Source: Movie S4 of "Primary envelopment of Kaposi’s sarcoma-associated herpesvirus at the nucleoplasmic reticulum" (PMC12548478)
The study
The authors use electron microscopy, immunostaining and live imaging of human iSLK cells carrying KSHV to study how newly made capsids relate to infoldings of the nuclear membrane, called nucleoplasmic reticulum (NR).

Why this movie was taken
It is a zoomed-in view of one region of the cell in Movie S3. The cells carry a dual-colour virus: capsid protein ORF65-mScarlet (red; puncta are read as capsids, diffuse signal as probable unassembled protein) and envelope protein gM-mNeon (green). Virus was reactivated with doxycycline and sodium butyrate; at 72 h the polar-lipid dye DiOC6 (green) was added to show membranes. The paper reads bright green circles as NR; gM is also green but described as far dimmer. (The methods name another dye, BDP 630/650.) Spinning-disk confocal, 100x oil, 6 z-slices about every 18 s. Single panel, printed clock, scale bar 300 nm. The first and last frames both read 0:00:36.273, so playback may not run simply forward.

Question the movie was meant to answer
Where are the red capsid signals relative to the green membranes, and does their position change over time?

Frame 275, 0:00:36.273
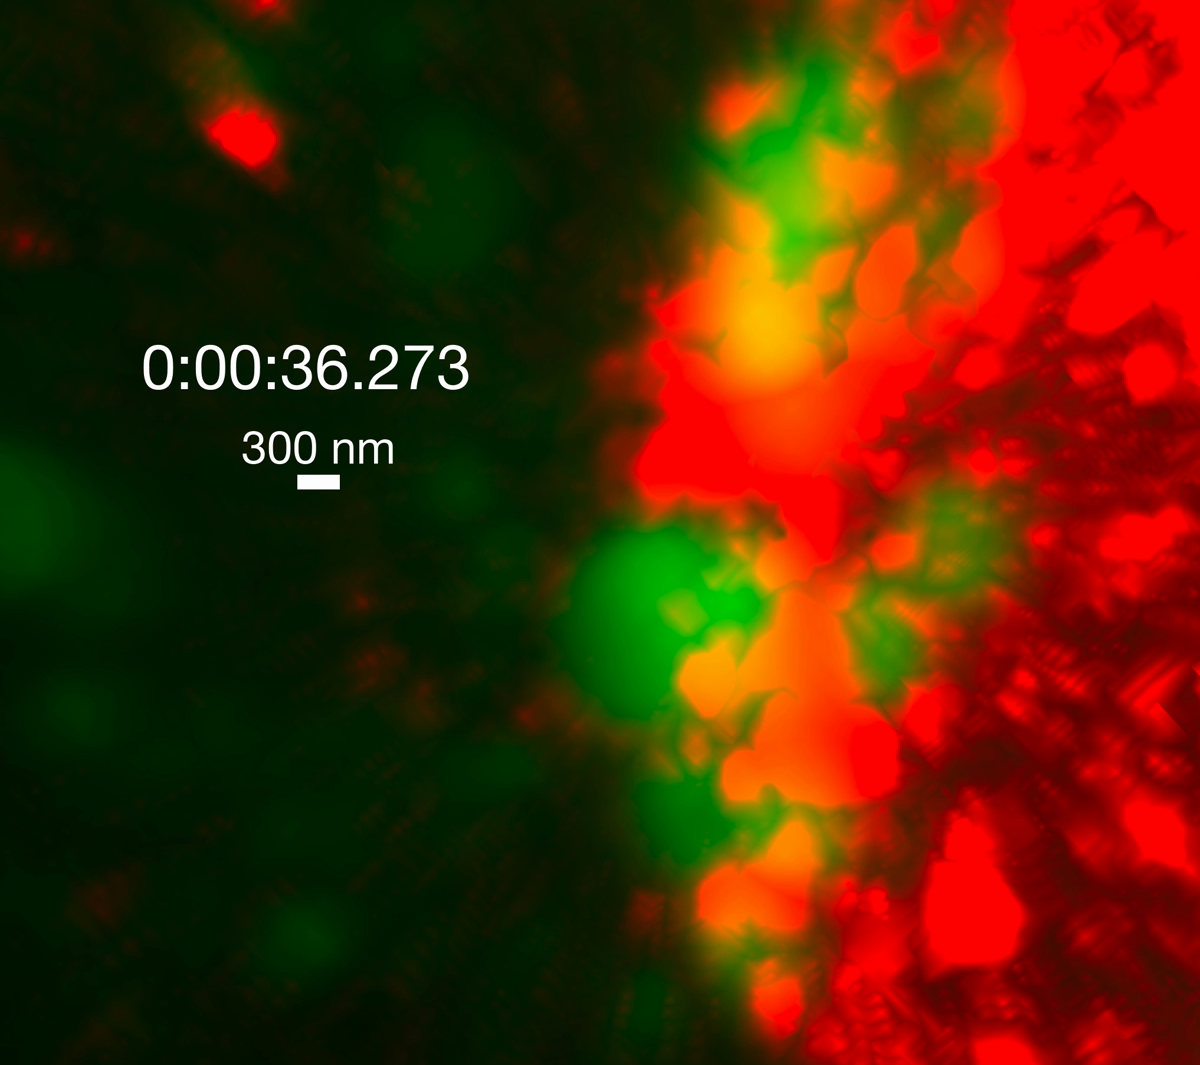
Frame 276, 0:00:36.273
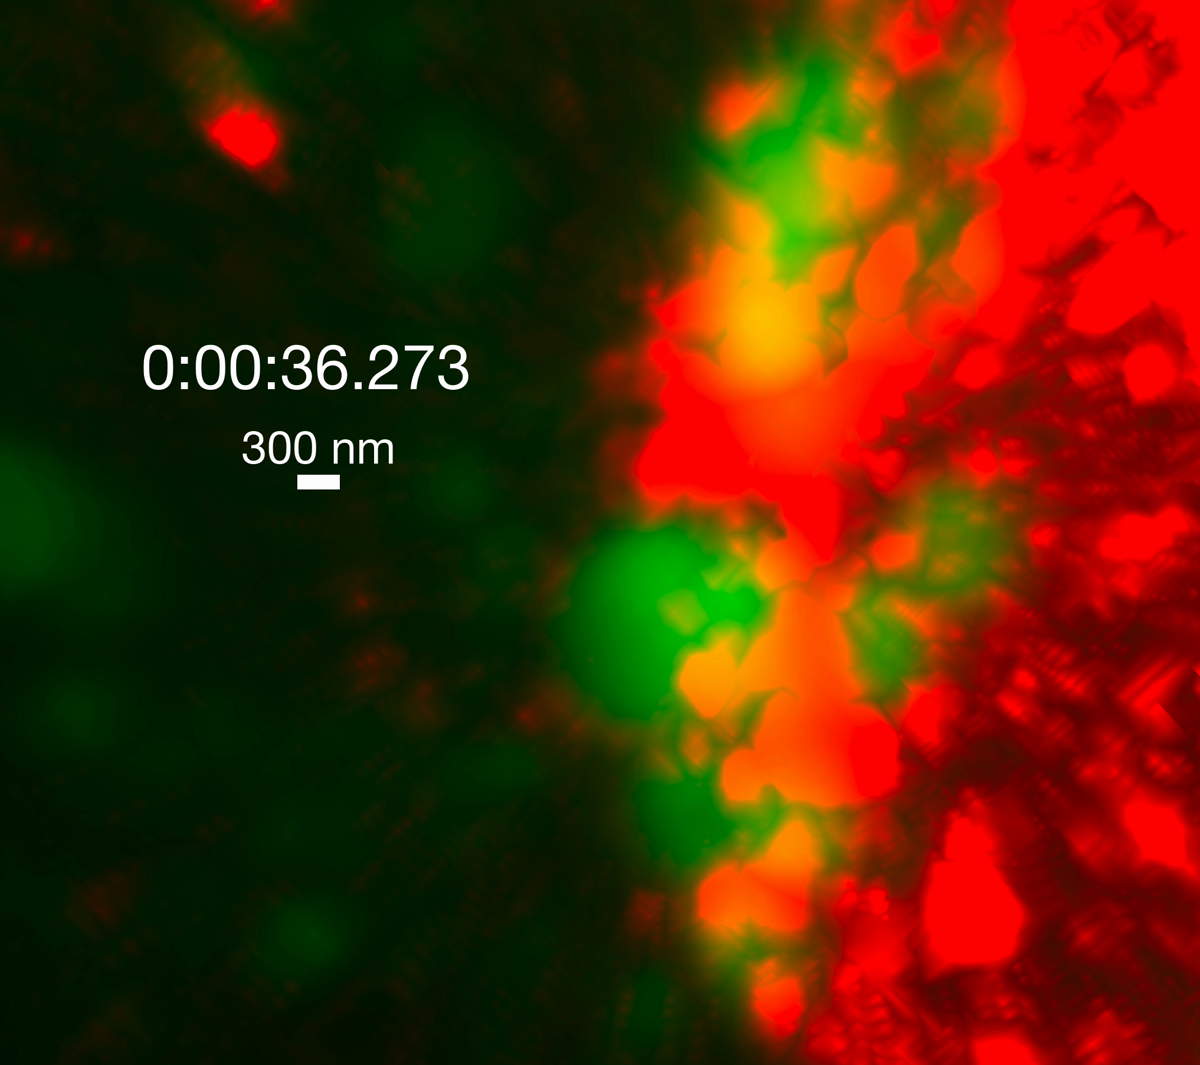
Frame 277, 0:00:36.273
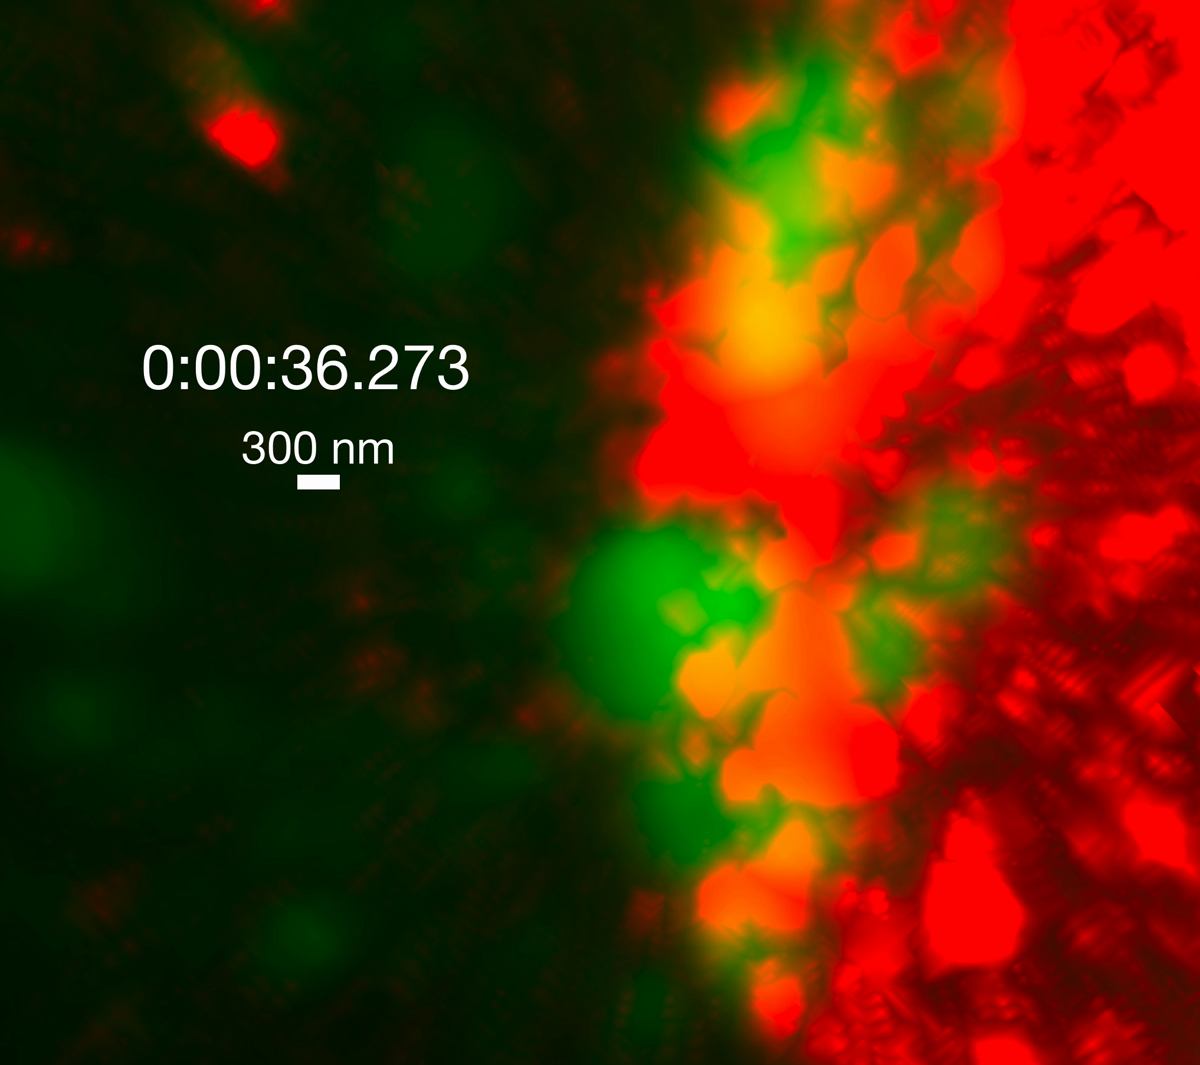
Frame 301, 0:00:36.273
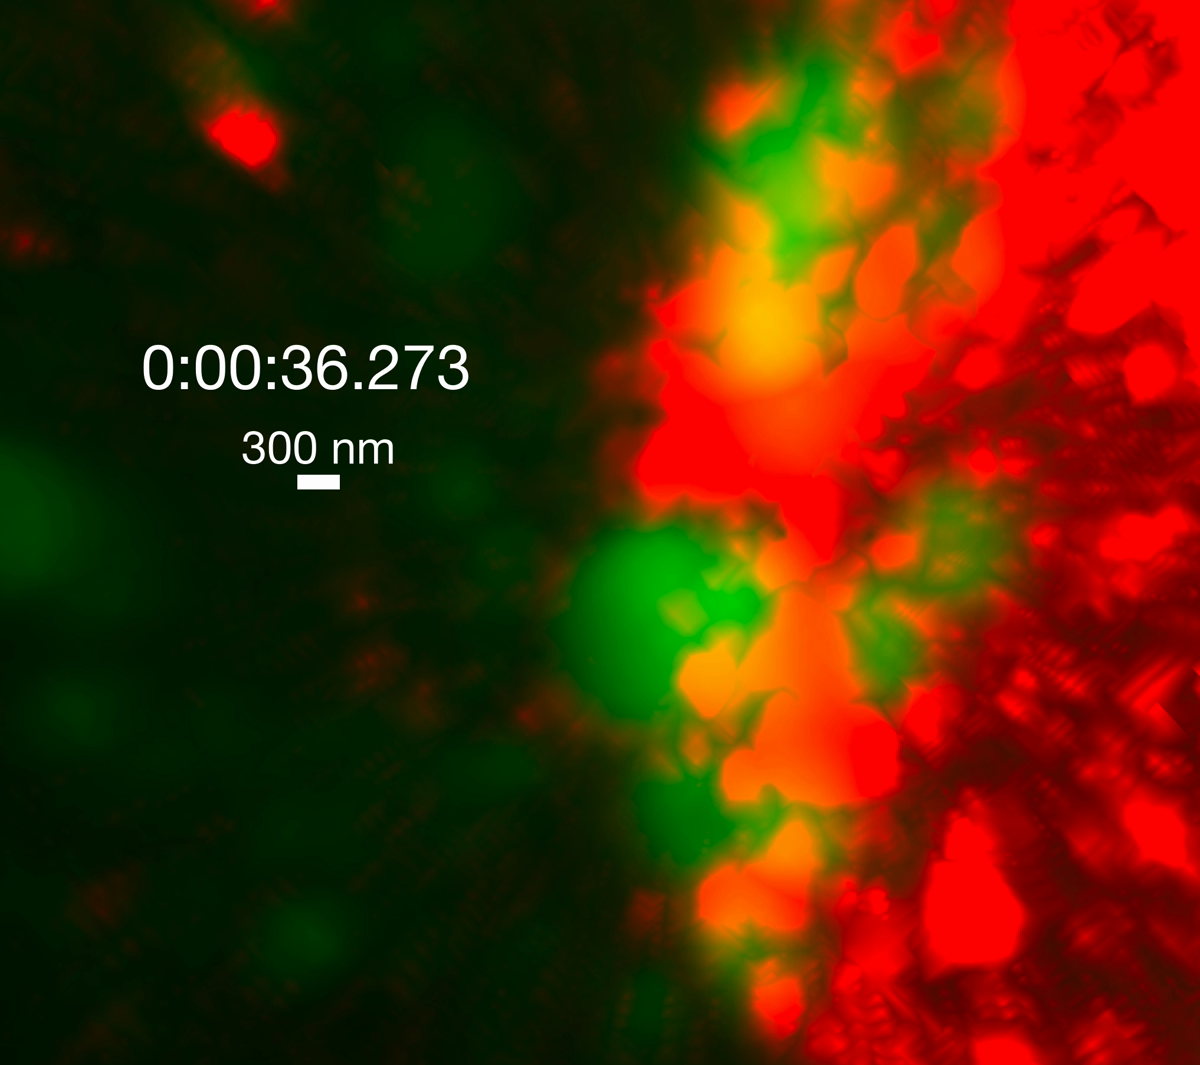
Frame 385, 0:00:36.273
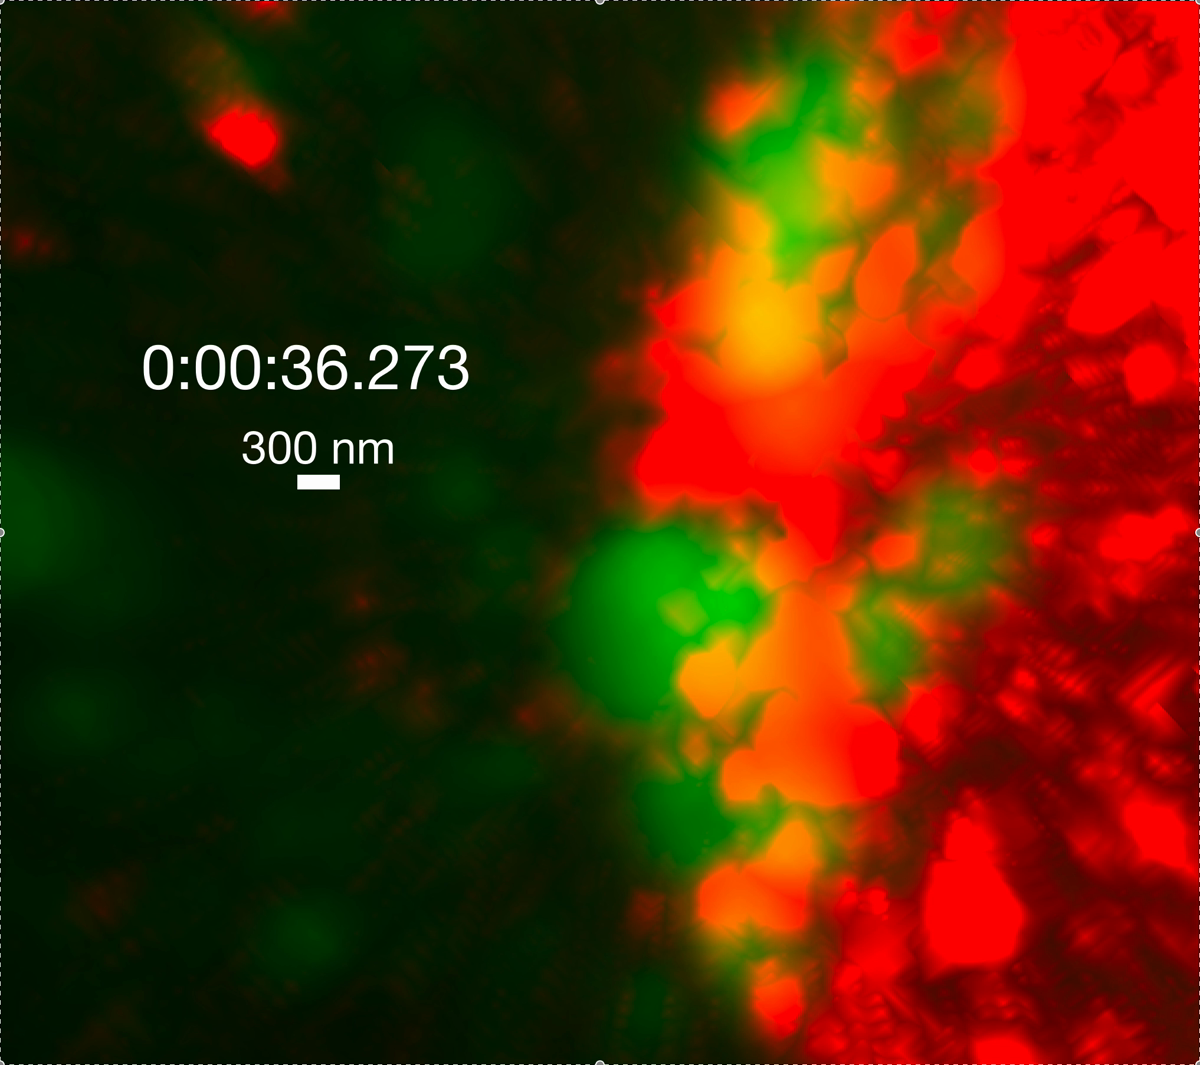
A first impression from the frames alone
A bright ORF65 cluster over one membrane body shrinks and splits within one 18 s interval. Seen (earlier notes against these frames): at 18.136 s one ORF65 cluster of about 0.7 by 0.9 µm covers the nucleus-facing half of the body. At 36.273 s a smaller cluster at the edge and a separate weak patch of 300 to 400 nm lie on that half. The surrounding membranes mainly shift together, so this is the clearest local change beyond shared movement. Known: capsids bud at the inner nuclear membrane, and nuclear capsids can exchange by diffusion. Inference: capsids may have left or been redistributed in a pocket of the infolding, or the body may have turned or changed depth. If capsids left, contact at such membranes would be brief rather than stable docking.

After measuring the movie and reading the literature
Viral protein patch shrinks over one membrane ball
In one infected cell, a patch of viral capsid protein seen over one membrane ball at the nuclear edge looked smaller and broken up 18 seconds later, but the protein pattern across that nucleus also changed greatly between pictures, so the images cannot show whether any capsids left.

The decisive tests cannot be run: there is no raw z-stack, no marker of the inner membrane, and the red is clipped. What follows concerns one body in one cell over one 18 s step.

The movie was meant to show capsids leaving a nuclear infolding. It contains two images swapped seven times; frames 275 to 463 are one still picture. Between them, a red patch of 1.0 by 0.7 um over the roundest membrane body gives way to a smaller saturated patch at its edge and a weak separate patch 0.3 um wide. Red falls in all 18 disc placements tried, but by anything from 14 to 71%. Green falls by 10-19%, so some change of depth or tilt is likely.

Movie S3 shows the same cell for longer. This step is the largest fall among 43 steps of four bodies; only two other steps are as large, both rises on one other body. It is therefore not a typical step, which goes against calling it routine, though it was also chosen because it looked striking. Red then stays low for one interval and rises again by 1:12. Red and green changes are unrelated over the 43 steps, which goes against depth as the general cause.

Does a red patch stay recognisable for 18 s? Only weakly. Across the nucleus, correlation after one interval is 0.51, against 0.42 for a flipped null and 0.98 for a synthetic 3 degree turn. It exceeds the null in 12 of 12 steps, so some pattern persists; the value resembles an image with about 70% replaced. My first test had missed this memory. Membrane shapes persist at 0.96-0.98. Linking one patch to the next is therefore unsafe.

My reading is a changing arrangement of dense nuclear ORF65 around a body that also moves, at about 60%. Diffusion would suffice if KSHV capsids behave like those of herpes simplex virus, which is inference. Redistribution in a pocket and a pure depth change remain open. Exit is not shown: the cytoplasm-facing half is nearly empty at both times, but an unseen exit between images cannot be excluded.

The source paper presents this region and interval as three capsids passing out through the infolding. Fig. 10B shows it too small to measure. It does not report the shrinking patch. Rapid capsid motion in nuclei is known from HSV-1. What remains new is small: a measured warning, from one cell, that 18 s sampling is too slow to follow these patches.

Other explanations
1. Change of depth, tilt or display alone, without real redistribution (about 17%). For: green falls 10-19% in this step, body moved 0.62 um, few z-slices, Imaris contrast change. Against: across 43 steps red and green changes are not related (Spearman 0.19, p = 0.23); in S3 green over this body falls by 16 in this step and by 16 in the next, when red does not change.
2. Redistribution in a pocket of the infolding (about 15%). For: a separate 0.3 um patch appears; largest fall of 43. Against: no inner-membrane or lamin marker; nothing places either patch inside the membrane.
3. Exit to the cytosol, as the S4 caption says (about 8%). For: red falls. Against: cytoplasm-facing half nearly empty at both times (mean R 3.8 and 0.7), no track crosses the body, red rises again by 1:12. An exit between the two images cannot be excluded.
Bleaching: unlikely; nuclear red 197-204 over most of S3, though clipping weakens this test.

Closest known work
Nearest: PMC12548478 (source, opened), same body and interval read as exit; not measured.
Nearest on mechanism: PMC8673650 (opened, passages), HSV-1 nuclear capsids subdiffuse (D 0.044-0.085 um2/s) and are never enriched at the envelope. Same: exchange of nuclear capsids; differs: single particles, other virus, no infoldings.
PMC4664973 (opened, passages): HCMV infoldings with capsids by FIB/SEM, spheres up to 1 um; fixed.
PMC3394720 (opened, passages): MCMV with fluorescent capsids, live tracks; no infolding clusters in the passages read.
PMC11801733 (opened, passages): source of the dual-colour KSHV; entry, not nuclear egress.
Left as new: only a measured, weak 18 s memory of ORF65 pattern in one KSHV nucleus.

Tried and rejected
Own claim of 'no detectable memory': overturned by the registered test with a 12 of 12 excess over null.
Own claim that such changes are equally common over every body: overturned; 2 of 42 other steps match in size, both on one body.
Depth as the common cause: red and green steps unrelated over 43 steps.
Occlusion of green by red: green runs smoothly across the patch edge.
Red registration within S4: matches scatter to unrelated offsets, r 0.44-0.84; green agrees, r 0.93-0.96, in five of six tiles, 0.77 in the sixth.
Other S4 bodies: red 186 to 162, 193 to 184, 38 to 25 with green down 7-15%.
Raw red correlation over bodies, 0.35-0.72 at lag 1, looks like persistence, but the fixed nuclear-edge gradient contributes; the mean-subtracted form is biased downward and may hide weak memory.
Upper body lost at time point 11 or 12 and late steps dropped; the last step of the question body (-100) was left out because the nucleus had changed shape.

